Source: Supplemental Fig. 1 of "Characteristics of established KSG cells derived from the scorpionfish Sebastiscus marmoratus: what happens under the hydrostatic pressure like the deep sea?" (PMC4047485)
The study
The authors characterise KSG, a fibroblast-like cell line grown from caudal fin tissue of the scorpionfish. They test culture with fish-derived serum and additives, transfection, and exposure to hydrostatic pressure.

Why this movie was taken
It belongs to the pressure experiment. KSG cells attached to collagen-coated, pressure-resistant glass were placed in a high-pressure chamber and viewed by differential interference contrast with a CCD camera. No fluorescent marker is described for this experiment; the image is grey-scale, a single panel. The label at upper left gives the pressure in megapascals (0 MPa in the first frame, 10 MPa in the last usable one). The experiment covered 0 to 40 MPa, with cells examined after 20 min; 10 MPa equals about 1,000 m depth. The file holds only about five distinct images, so it is closer to a series of stills than continuous filming. Real time between images, the full list of pressures shown and the scale are not given.

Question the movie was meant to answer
Does hydrostatic pressure affect the shape and attachment of these cells, and if so, at which pressures?

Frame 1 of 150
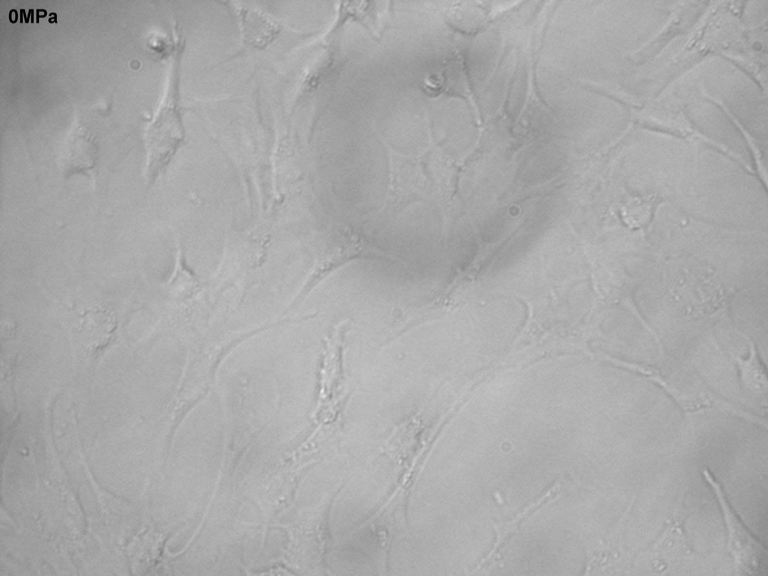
These fibroblast-like cells, derived from scorpionfish caudal fin, are attached and spread at 0 MPa, the baseline before pressure is added. Many are drawn out into spindles or branched shapes, with long tapering processes that reach toward or cross their neighbours. Granules, probably vesicles and other organelles, crowd the thicker cell bodies, while the flat margins are so thin that they almost vanish in this unlabelled DIC contrast. A few small, rounded, refractile bodies could be poorly attached cells, blebs or debris.

In fibroblasts generally, such a shape is a balance of forces: integrins grip the collagen at focal adhesions, actin–myosin stress fibres pull on those grips, and microtubules support the long processes. None of these molecules is visible here, but the extended tips imply that adhesion is holding against tension.

Hydrostatic pressure pushes equally from all sides, so it does not simply flatten a cell. It favours molecular states of smaller volume; in other cells, high pressure can depolymerise actin and microtubules, order membrane lipids and weaken adhesions. If that happens here, processes should retract and cells round up or detach. The experiment asks at what pressure, if any, a shallow-water fish's cells lose this spread form.

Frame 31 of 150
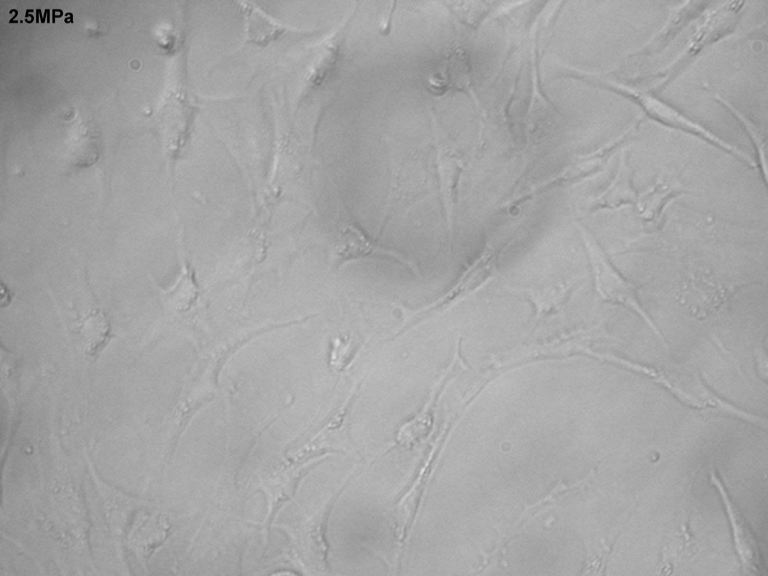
At 2.5 MPa, equivalent to about 250 m depth, the KSG cells still hold the collagen and keep their spindle or branched form, so their adhesions and cytoskeleton are evidently still bearing tension. They have begun to draw in, though. Near the upper right a cell now has a thicker, sharply tapered spindle body, the branched web of thin processes near the upper centre has given way to one slender spindle, and a long curved process at the lower left has almost gone. Below the centre a flat, granular cell has gathered into a compact body on one long process. The elongated granular cell near the centre is replaced by a small, compact refractile body, perhaps a retracted cell, although it could also have moved away.

Thin sheets giving way to thicker bodies on persistent processes suggests that actomyosin tension is beating protrusion at the flat edges, rather than that the cytoskeleton is collapsing. In attached mouse fibroblasts, 15 to 30 MPa for 10 min made little difference beyond filopodial retraction, and 60 MPa was needed for drastic retraction and detachment (PMC8325925). With the elapsed time unknown and no unpressurised control, this could be a mild pressure effect or ordinary crawling; a small focus shift may also sharpen some margins.

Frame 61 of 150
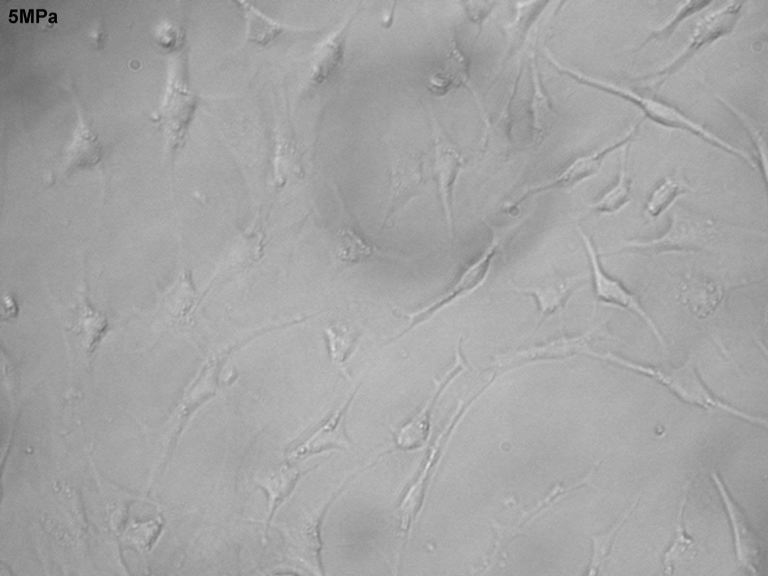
Many KSG cells at 5 MPa (about 500 m depth) are drawing in their thin margins while keeping their end anchors. The spindle cells right of centre now have narrower, better-defined bodies between tips that have hardly moved. Two ruffled cells nearby are more compact, and a cell at the upper left has gone from blurred and rounded to tapered. With the ends held, lost spread area would leave a thicker body, which DIC shows in sharper relief, though refocusing could add to this.

Probably actomyosin tension now outweighs protrusion at the flat edges, while the adhesions at the tips still hold. Wholesale loss of actin or microtubules would be expected to take the long processes too, and most persist. The small body near the centre has become a broader, tapered cell, so my suggested retraction there was not lasting. The shift towards slimmer cells hints at an early pressure response, but without a control, ordinary crawling remains possible.

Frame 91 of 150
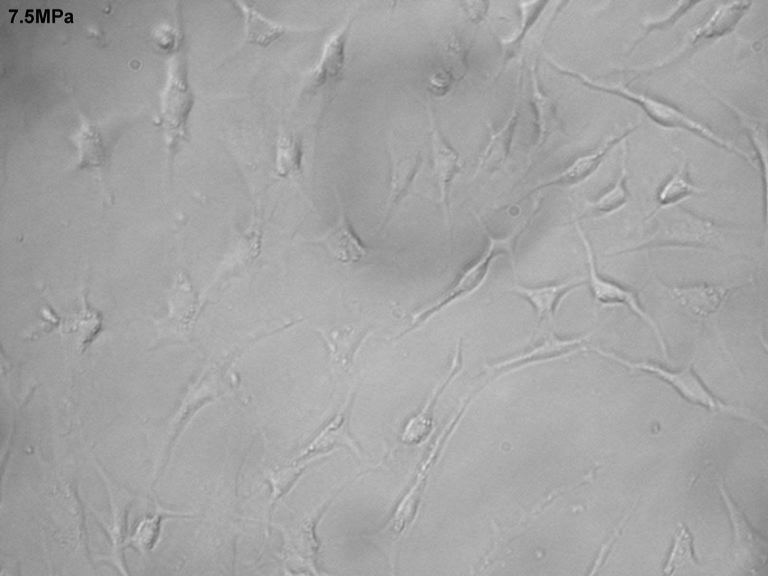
At 7.5 MPa (about 750 m depth), the drawing-in of the KSG cells continues. The ruffled cell on the right, outside the star-shaped cell, has become a compact, strongly refractile body with thin strands trailing from it. One in the upper left has become compact too, and one at the lower left has a tight body between thin processes, probably because contraction has pulled in its margins while the tips still grip.

The flatter cells show the same trend more gently. The central spindle's fan-shaped upper end has hollowed into a fork, the star-shaped cell has clearer arms with curved-in edges between them, and the flat, granular cell near the right edge has lost part of its broad margin and tapers. Such arms need no new growth: membrane retracting between fixed adhesions leaves them behind.

One exception is the small cell near the centre, which has flattened and fanned out further, so actin assembly and new integrin contacts probably still work there. Rounded bodies already present at 0 MPa look no sharper than before, so focus alone is unlikely to explain the rising relief of the others. This strengthens the slimming seen at 5 MPa as a trend across many cells, but pressure and time in the chamber still rise together.

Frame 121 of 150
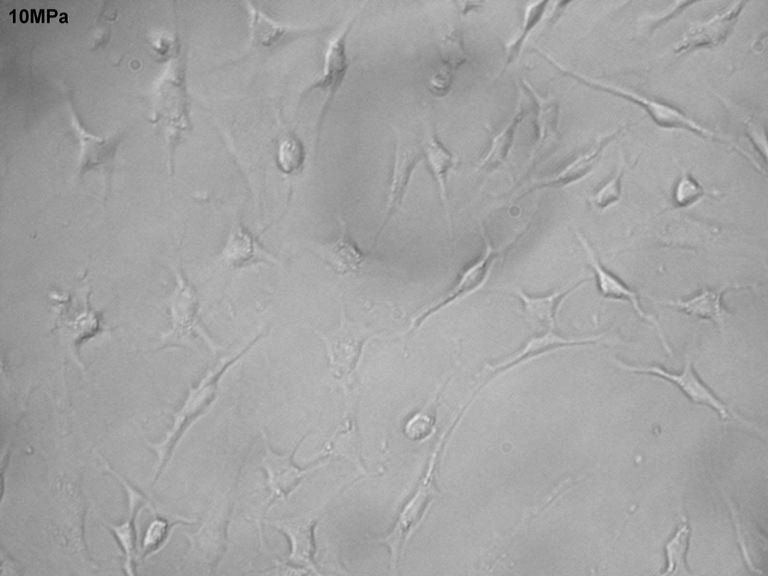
At 10 MPa (about 1,000 m depth), most KSG cells still grip the collagen and keep spindle or star shapes, but the drawing-in has gone further. The compact cell in the upper left is now a smooth oval with only thin strands trailing from it, and the cell below centre has rounded while its long upper process has thinned. The refractile cell on the right is more nearly round, and the compact cell at the lower left stands out more strongly. The strands are probably retraction fibres, left where the tips still stick as contraction or weakening adhesion pulls in the body. Mitosis could round one such cell, but is a poor explanation for several that keep pointed outlines; damage remains possible.

Elsewhere, the central spindle's fork has narrowed, and the spindle at lower right has shortened the process that reached its neighbour, leaving a gap. The flat granular cell near the right edge has shrunk into a small, thicker body with pointed arms, and the broad, curved cell at the lower left is now a slim, straight spindle. The cell near the centre that re-spread stays flat.

The balance has moved clearly towards contraction, which fits a graded pressure effect without proving one. The surviving long processes argue against general cytoskeletal collapse or widespread detachment.

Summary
KSG fibroblasts hold their shape by balancing adhesion to collagen, actin-driven spreading and actomyosin tension, with microtubules probably supporting the long processes. None of these molecules is visible here. At 0 MPa (frame 1) the cells are broadly spread, with thin margins and overlapping processes. At 2.5 MPa (frame 31) some thin sheets have given way to thicker bodies on long processes. By 5 MPa (frame 61) many have narrowed between tips that hardly move, probably because tension exceeds spreading at the flat edges. At 7.5 MPa (frame 91) margins hollow into arms and several cells become compact and refractile, while one near the centre re-spreads. At 10 MPa (frame 121) most are slim spindles or stars, and a few have rounded, with thin strands trailing from some. The population becomes steadily more slender and more clearly separated: the share of the field with strong cell relief rises at every step, from about 0.4% to 5.5%. Real intervals are unknown, so no rates can be given, and pressure rises together with elapsed time.

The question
The movie answers this partly. Attachment largely survives to 10 MPa: most cells remain anchored in all five images, with no sign of mass detachment. Shape does change, starting by 2.5 MPa (frame 31), plainly by 5 MPa (frame 61), and progressing to a few rounded cells by 10 MPa (frame 121). The change is graded, without a sharp threshold, and at least one cell runs against it. Refocusing is unlikely to be the main cause, because rounded bodies present from the start keep the same contrast. A contractile effect of pressure fits, but without an unpressurised control, a return to 0 MPa or known intervals, time in the chamber and crawling remain alternatives. In attached mouse fibroblasts, drastic retraction and detachment came at 60 MPa, with little change at 15 to 30 MPa (PMC8325925), so these fish cells may be more sensitive, or the chamber itself may stress them. Effects between 10 and 40 MPa cannot be judged here.

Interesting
First, a few cells round up while close neighbours stay spread, notably in the upper left, below centre and on the right (frames 91 and 121). This could be stronger contraction, weaker adhesion or damage; mitosis fits several at once poorly. The rounding is clear but its cause is not; DNA and viability dyes, or a myosin inhibitor under pressure, could separate these.

Second, the lower-right spindle appears joined to its neighbour through 7.5 MPa, but the link is gone at 10 MPa (frame 121). Cell–cell contacts might fail before attachment to collagen, or one process may simply have retracted. This is one case, so my confidence is low. Cadherin and paxillin reporters, with many pairs scored against controls, would test it.

Third, the small cell near the centre is compact at 2.5 MPa, tapered at 5 MPa, and flat and fanned out at 7.5 and 10 MPa, while its neighbours contract. It probably builds new adhesions under pressure, though cell identity across such gaps is only fairly secure. Continuous filming with labelled actin would show whether spreading persists, and up to what pressure.

